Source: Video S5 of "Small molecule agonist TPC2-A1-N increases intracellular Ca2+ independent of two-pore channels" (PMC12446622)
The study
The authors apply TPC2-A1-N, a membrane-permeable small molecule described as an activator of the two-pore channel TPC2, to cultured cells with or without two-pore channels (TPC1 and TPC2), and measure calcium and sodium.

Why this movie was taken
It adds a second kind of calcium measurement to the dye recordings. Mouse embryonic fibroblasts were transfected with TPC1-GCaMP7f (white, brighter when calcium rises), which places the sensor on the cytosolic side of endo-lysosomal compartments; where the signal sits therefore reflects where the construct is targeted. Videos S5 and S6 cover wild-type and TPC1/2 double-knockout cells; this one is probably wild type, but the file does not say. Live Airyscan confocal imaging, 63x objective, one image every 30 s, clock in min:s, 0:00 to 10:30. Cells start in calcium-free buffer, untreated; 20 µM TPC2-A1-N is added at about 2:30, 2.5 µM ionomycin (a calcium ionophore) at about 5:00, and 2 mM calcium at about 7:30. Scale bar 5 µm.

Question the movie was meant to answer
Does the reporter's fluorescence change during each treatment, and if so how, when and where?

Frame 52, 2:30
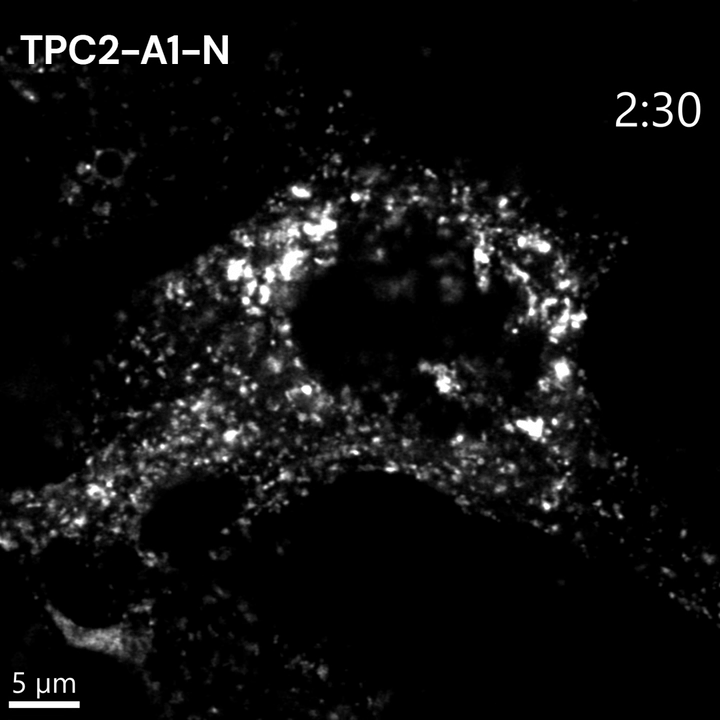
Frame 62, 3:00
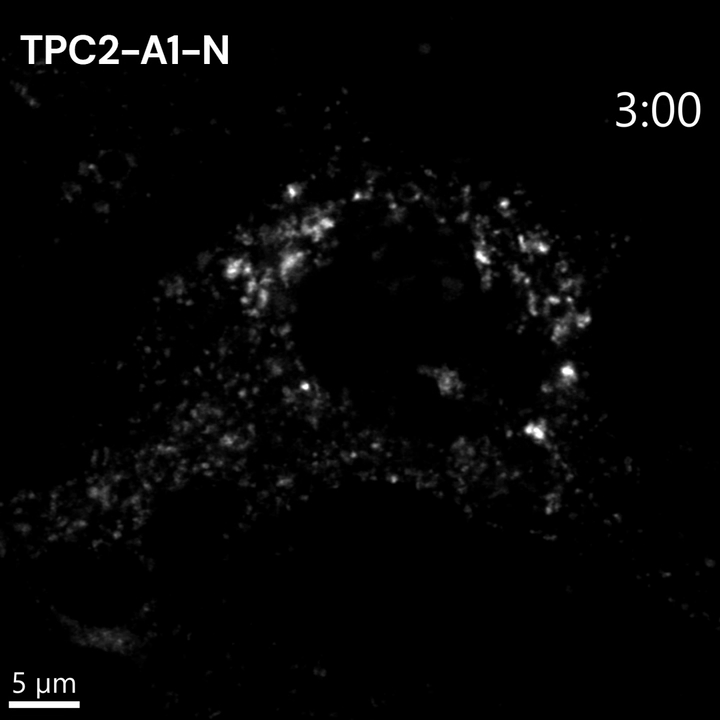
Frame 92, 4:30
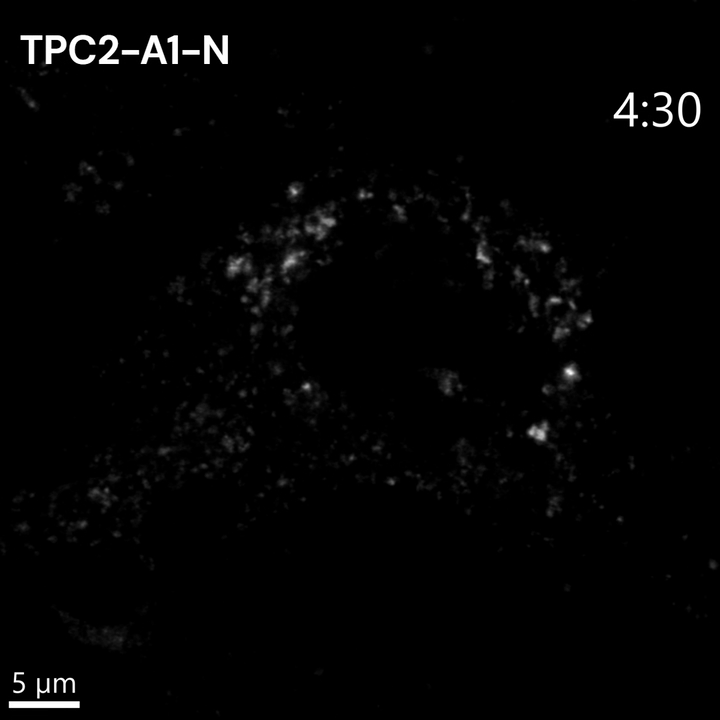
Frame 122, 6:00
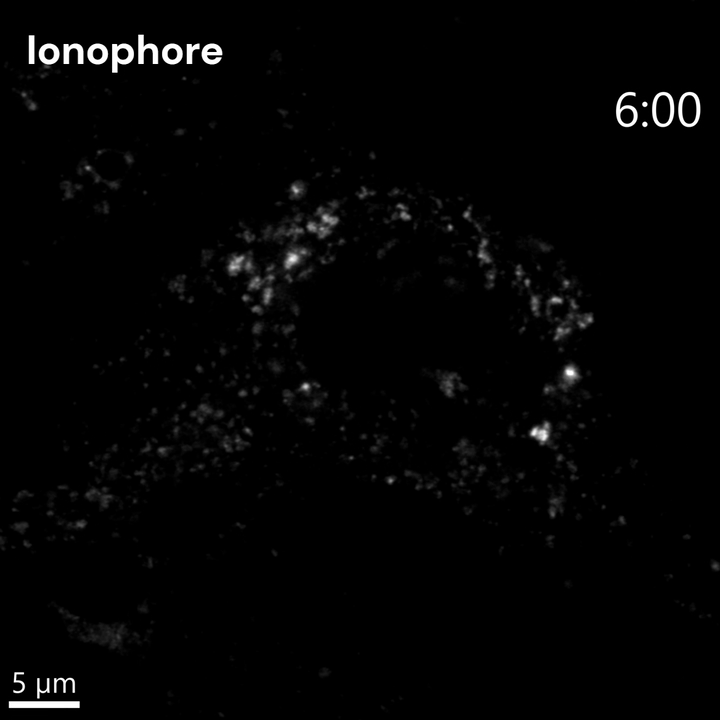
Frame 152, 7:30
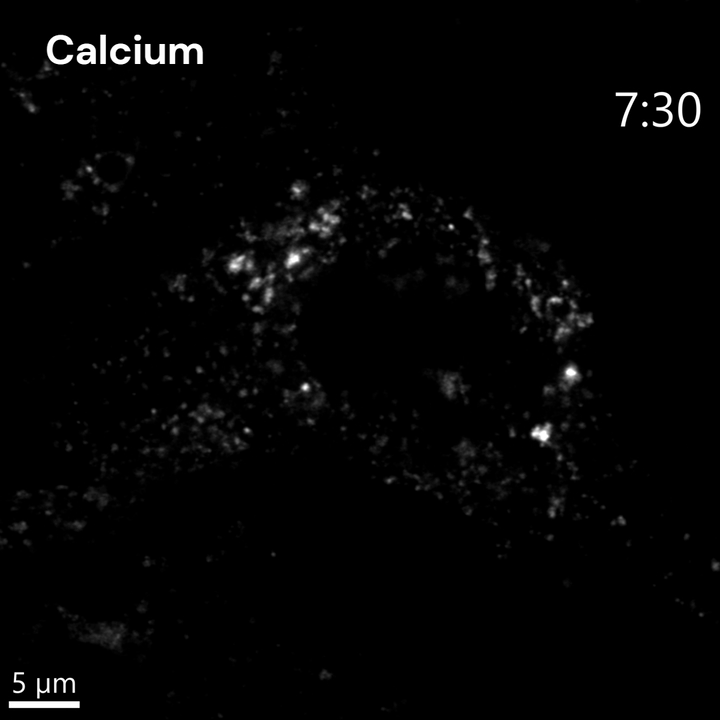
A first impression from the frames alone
Endo-lysosome transport stops under the agonist while calcium appears to be still falling. In the untreated cell the small peripheral organelles rearranged between every pair of images. From 3:00 they hold nearly the same pattern through the rest of the agonist period and all of ionophore, so the arrest outlasts the calcium peak and starts before ionomycin. ATP-driven calcium pumps normally do much of the clearing, so if the dimming is calcium removal, general ATP loss is a less easy explanation and a block on motors, adaptors or microtubules becomes more likely. If acidification causes the dimming instead, mitochondrial uncoupling by the compound could explain both the arrest and the dim sensor. This is inference. The notes cite slowing of lysosomes by this agonist in HeLa cells, so the new element is the timing relative to calcium.

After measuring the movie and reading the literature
Endo-lysosomes freeze under TPC2 drug, even without TPC2
Within a minute of adding a drug sold as a TPC2 activator, the small endo-lysosomal organelles of one normal fibroblast and of one fibroblast line lacking TPC2 almost stopped rearranging, although no untreated or solvent-only run exists to prove the drug is the cause.

What cannot be tested comes first. There is no vehicle run, washout, calcium buffer or calcium-insensitive marker with this reporter, and images are 30 s apart. What follows is a sighting in two cells, one per genotype; its cause is inferred.

The first reader saw restless endo-lysosomes hold one pattern from 3:00 to 7:30. The pixels agree. Untreated images 30 s apart correlate at about 0.2 and spots are re-found barely above chance. From 3:00 the correlation is 0.74, then 0.82-0.91. Dimming untreated images does not imitate this, nor do intensity scaling or mask choice, and 17 of 17 tiles change. Two neighbouring regions in the field also settle, one less strongly. Slow remodelling continues, so this is near-arrest.

Timing: organelles were still rearranging between 2:00 and 2:30, when the flash appears, and locked between 2:30 and 3:00, two minutes before ionomycin. The reader's 'calcium still falling' is harder to judge. The reporter is at 0.81 of baseline by 3:00 and 0.35 by 5:00, but the paper's Fura-2 traces show calcium declining slowly for about 4-6 minutes without a comparable dip (lower dose). The two sensors disagree, which may mean that GCaMP is dimmed by acid or otherwise. So the arrest clearly outlasts the bright flash, but it is not shown to outlast raised calcium.

V6, the TPC1/2-knockout cell, freezes at the same step, 0.10-0.21 to 0.72-0.79, in 8 of 8 tiles. Its dim periphery freezes less, to 0.41-0.56. Its reporter puts TPC1 back, so the movie excludes a need for TPC2 only. The ER movies have a DMSO step, which did not slow the ER. Under agonist the ER kept rearranging in V1 and V3 and slowed somewhat in V2 and V4, with fading signal. That neither proves nor excludes a whole-cell effect.

The source paper reports a TPC-independent calcium rise, and I found nothing there on motility; Fig. S11 could be read only as a legend. The effect itself is known: TPC2-A1-N impairs vesicle motility in HeLa cells, credited to TPC2. Calcium-triggered actin is a known way to freeze lysosomes and remains a candidate, despite its failure with ionomycin in calcium-free medium. pH, energy and sodium changes are equally untested.

What is left as new is the knockout result: 1 of 1 cell without TPC2. The deciding test is fast tracking of a calcium-insensitive lysosome marker in TPC1/2-knockout cells without the TPC1 reporter, DMSO against drug, with BAPTA, latrunculin or INF2 loss, pH and ATP sensors, and washout.

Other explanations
1. Calcium-mediated actin reset. For: it freezes lysosomes, mitochondria and ER within seconds; onset follows the spike; Fura-2 in the source shows calcium still raised for about 4-6 min after agonist (10 uM), so the freeze may lie within the calcium rise. Against: ionomycin in calcium-free medium did not induce it in MCF-7 cells; ER here did not lock equally. About 35% as main step.
2. TPC2 opening with alkalinisation. Against: 1 of 1 knockout cell freezes. Not excluded: TPC1, restored by the reporter. Under 10%.
3. Uncoupling, ATP loss, cytosolic acidification. For: GCaMP falls below baseline while Fura-2 mean traces do not, so the dim sensor may not be calcium. Against: ER still rearranges in V1 and V3. No pH or ATP measurement. About 30%.
4. Dimming, display, codec or selection artefact. Tested and rejected. Under 3%.
5. Time in calcium-free buffer, light or the addition. Abrupt onset in 2 of 2 argues against it; untested by vehicle. 10-15%; the remainder of the 25% is undetermined.
6. Fast excursions between images: cannot be excluded; only net displacement is shown to fall.

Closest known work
PMC7108868 (opened), nearest: TPC2-A1-N but not A1-P strongly and reversibly impairs vesicle motility in HeLa cells, in step with rising vesicle pH; credited to TPC2. Differs: TPC2-overexpressing HeLa; video also shows a pore mutant whose motility result the text I read does not state; no TPC2-null motility test in the passages read.
PMC9346130 (opened): TPC2-A1-N slows lysosomes in HeLa and SK-MEL-5; credited to native TPC2. A TPC2-KO line was made, but the passages read give no motility in it.
PMC5140269 (opened): calcium-driven actin freezes lysosomes; transient, other triggers.
PMC11245118 (opened in part): INF2 actin governs endosome and lysosome motility; no agonist.
PMC12446622 (source): calcium rise without TPCs; no motility found.
Left as new: the same drug effect in fibroblasts, and in a cell without TPC2.

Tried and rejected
Rejected as causes: repeated frames, drift, dimming and requantisation, bright-clump selection, newly bright spots and mask choice, debris beside the V6 cell (masked, arrest stays).
Withdrawn: that the arrest clearly outlasts calcium. Fura-2 stays raised for minutes, so the GCaMP fall may mislead; and in V6 the sensor rises again in ionophore.
Measurements against my reading: ER correlation rises under agonist in V2 (about 0.40 to 0.44-0.56) and slightly in V4 (0.17 to 0.28), so some ER slowing is possible. ER controls do not model photon noise, and ER cells were washed in 2 mM calcium. Near-unity ER values from 7:00 in V1 and late in V3 and V4 come from black frames. V6 peripheral and faintest spots freeze weakly. V6 loosens at 7:00->7:30 (0.54).

